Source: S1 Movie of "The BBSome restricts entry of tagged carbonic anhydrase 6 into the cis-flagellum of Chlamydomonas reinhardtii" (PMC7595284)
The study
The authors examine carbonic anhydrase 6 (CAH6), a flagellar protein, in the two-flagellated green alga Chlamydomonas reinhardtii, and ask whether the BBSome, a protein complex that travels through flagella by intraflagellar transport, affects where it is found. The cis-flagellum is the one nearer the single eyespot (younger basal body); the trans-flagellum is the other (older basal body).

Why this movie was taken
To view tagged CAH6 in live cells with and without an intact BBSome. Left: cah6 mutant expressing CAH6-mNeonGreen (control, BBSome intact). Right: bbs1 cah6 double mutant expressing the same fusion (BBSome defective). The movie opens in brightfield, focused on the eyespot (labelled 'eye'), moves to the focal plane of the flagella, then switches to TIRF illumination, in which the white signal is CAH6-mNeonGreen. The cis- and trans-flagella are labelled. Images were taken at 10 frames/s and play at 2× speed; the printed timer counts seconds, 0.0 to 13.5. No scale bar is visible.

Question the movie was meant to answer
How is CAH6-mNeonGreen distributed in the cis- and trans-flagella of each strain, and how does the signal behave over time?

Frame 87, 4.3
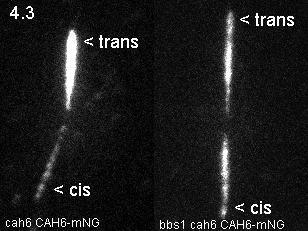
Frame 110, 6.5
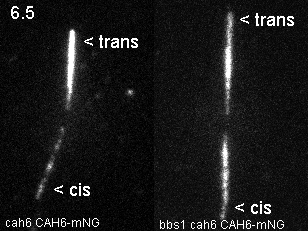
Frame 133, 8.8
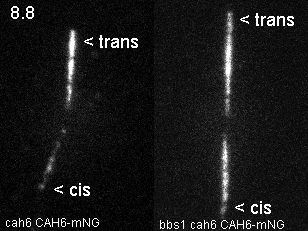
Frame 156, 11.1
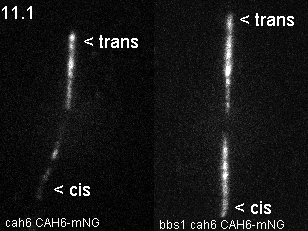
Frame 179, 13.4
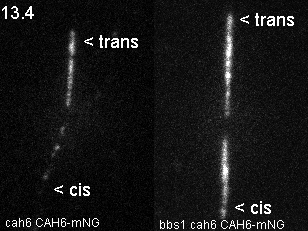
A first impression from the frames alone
The basal CAH6 punctum in the cis-flagellum fades, then reappears at the same place. Seen: a spot near the cis base is present early, weak around 7.3-7.8 s, clearer at 8.3-9.4 s, diffuse or absent from about 9.9 to 12.4 s, and distinct again at 13.4-13.5 s in nearly the same position. The earlier notes treat it mainly as a stationary punctum. Inference: bleaching alone cannot bring a spot back, so either the same cluster moved in height or CAH6 returned to a favoured site near the flagellar entrance. If new protein arrived, CAH6 does enter the control cis-flagellum, which would favour removal over a complete entry block. The signal is weak and flicker is a serious alternative.

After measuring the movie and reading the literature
Flagellar spot returns, perhaps by drifting back
In one algal cell, a faint enzyme spot near the base of a flagellum fades and comes back three times, and in one clear and one likely case a spot already inside the flagellum moves back to that place, so the return is not evidence of new protein arriving from the cell.

Missing first: no marker reports flagellar height, there is one control cell and no second movie, and a record-wide test for transfer into the base was null. What follows rests on three events in one flagellum.

The first reader saw a basal spot in the control cis-flagellum fade and return. A kymograph from every TIRF frame confirms it. The signal returns three times after frame 102: near frames 123, 170 and 177, by 19, 17 and 15 grey units, about 4.5-6 times the noise measured on the flagellum itself. Between them it weakens to about 10 rather than vanishing, and the last return is seen for two frames only. Such rises are not special to the base: five other windows along this flagellum have 3-7 of them and one has a single one.

Where does the light come from? In the first return a maximum steps from 32 px at frame 124 to 26 and 23 px, and the stretch it left goes dark. The third is similar but less clean, with total cis signal falling. The second has no visible source. So 2 of 3 returns fit puncta already in the flagellum moving back; by chance, 2 of 3 would show such a neighbouring loss about 10% of the time. Only one of five basal falls has a clear neighbouring gain. I put this explanation at 60%. That the motion is diffusion is inferred, from the paper and from simulations in which such returns are common.

Height was the reader's alternative. The rest of cis and trans do not brighten in step with the base, which argues against lifting of the whole flagellum; local bending is open. Photoswitching of mNeonGreen could explain the two-frame second return. Arrival from the cell is not excluded there, but no track comes from the gap side.

One feature exceeds free diffusion in simulation: maxima sit at 20-23 px 53 times in 69 frames, against at most 32 at the 95th percentile. A trap, a slow cluster or fixed shape could each cause it. One bright bbs1 flagellum without the band is no test.

A caution: the control panel jumps between frames 101 and 102 while bbs1 is flat. Frames were probably removed; the three returns come later.

The paper already reports random walk of CAH6-mNG in both flagella, plots it for cis, and shows weak cis recovery after bleaching; its model is reduced, not absent, cis entry. The returning spot therefore cannot separate entry limits from removal. Position-dependent mobility is known for PKD2 and OCR-2. The event is real and ordinary; a preferred basal dwell site remains a weak lead.

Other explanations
1) Fluorophore switching. For: return 2 flashes for two frames in place; mNeonGreen switches between bright and dark states (PMC6031688). Against: does not predict the stepwise arrival at frames 122-126. About 15% for returns 1 and 3; perhaps 40% for return 2. 2) Height change. For: no marker; Fig 1A draws the flagella as arching, so depth can vary along them; the dim zone at s=28-34 and bright band at s=22 could be fixed shape. Against: no common-mode change (frame-difference correlation of base with rest of cis -0.06, with trans -0.25). Whole-flagellum lifting is disfavoured; a local bend is not excluded. About 13%. 3) New CAH6 from the cell body. For: return 2 has no seen source and total cis signal rises 1309 to 1816 over frames 170-173; return 1 also has a total rise (2613 at 122 to 3043 at 124) before the base peaks. Against: no track comes from the gap side and the gap window stays at 0.4-3.8 after frame 111; the rise at 170-173 is shared with s=36-60. The lit base may not be the true flagellar base, so this is not excluded. About 10%. 4) Noise: unlikely, 4.5-6 times on-flagellum noise in three events, though selected from about 78 frames. 5) Illumination: unlikely; background and trans do not rise together with the base. Separate, unresolved: the favoured position. Maxima fall at s=20-23 53 times in 69 frames against a 95th percentile of at most 32 in free-diffusion simulations, and the mean there is 2.1 times the adjacent zone (that ratio alone is not unusual for slow diffusion, P 0.05-0.07 at D=1 and 0.06 at D=3, N=15). A trap, a slow cluster or fixed shape could each do it. The bbs1 cis-flagellum lacks such a band, but it is one much brighter flagellum.

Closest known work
Nearest: PMC7595284 itself (source; passages and figures opened): same fusion, strain and random walk of cis puncta (Fig 4A-B). Left as new: only a possible preferred dwell position at the basal edge, in one flagellum. PMC10846610 (opened, passages): PKD2-mNG in Chlamydomonas has a slowly diffusing ~2.7 um proximal pool and an anchored distal one; same idea of position-dependent mobility, different protein and scale. PMC9300729 (opened, passages): C. elegans OCR-2 motion differs by place along the cilium; different organism, and its confinement is at the tip. PMC7963478 (opened, passages): Chlamydomonas PLD enters cilia mostly by diffusion and exits via BBSome; similar membrane cargo, no basal dwell site in the passages read. PMC6031688 (opened, passages): mNeonGreen photoswitching; bears on the blinking rival.

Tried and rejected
Dark-noise test replaced by on-flagellum noise, which weakens the significance. Common-mode test: no shared dimming and brightening. Record-wide base-neighbour exchange test: null, against transfer as a general rule. Event census: 3 rises of 10 or more at the base, 2 with neighbour loss; 5 falls, 1 with a neighbour gain above 5; similar rises elsewhere in the flagellum. Single-emitter calibration: an off-flagellum spot is on for frames 103-114 at about 1,600-3,000 units, above the basal jumps; stoichiometry unknown, so molecules were not counted. Other flagella: too dense to follow puncta. First simulation run failed on a shape error; rerun in a check.

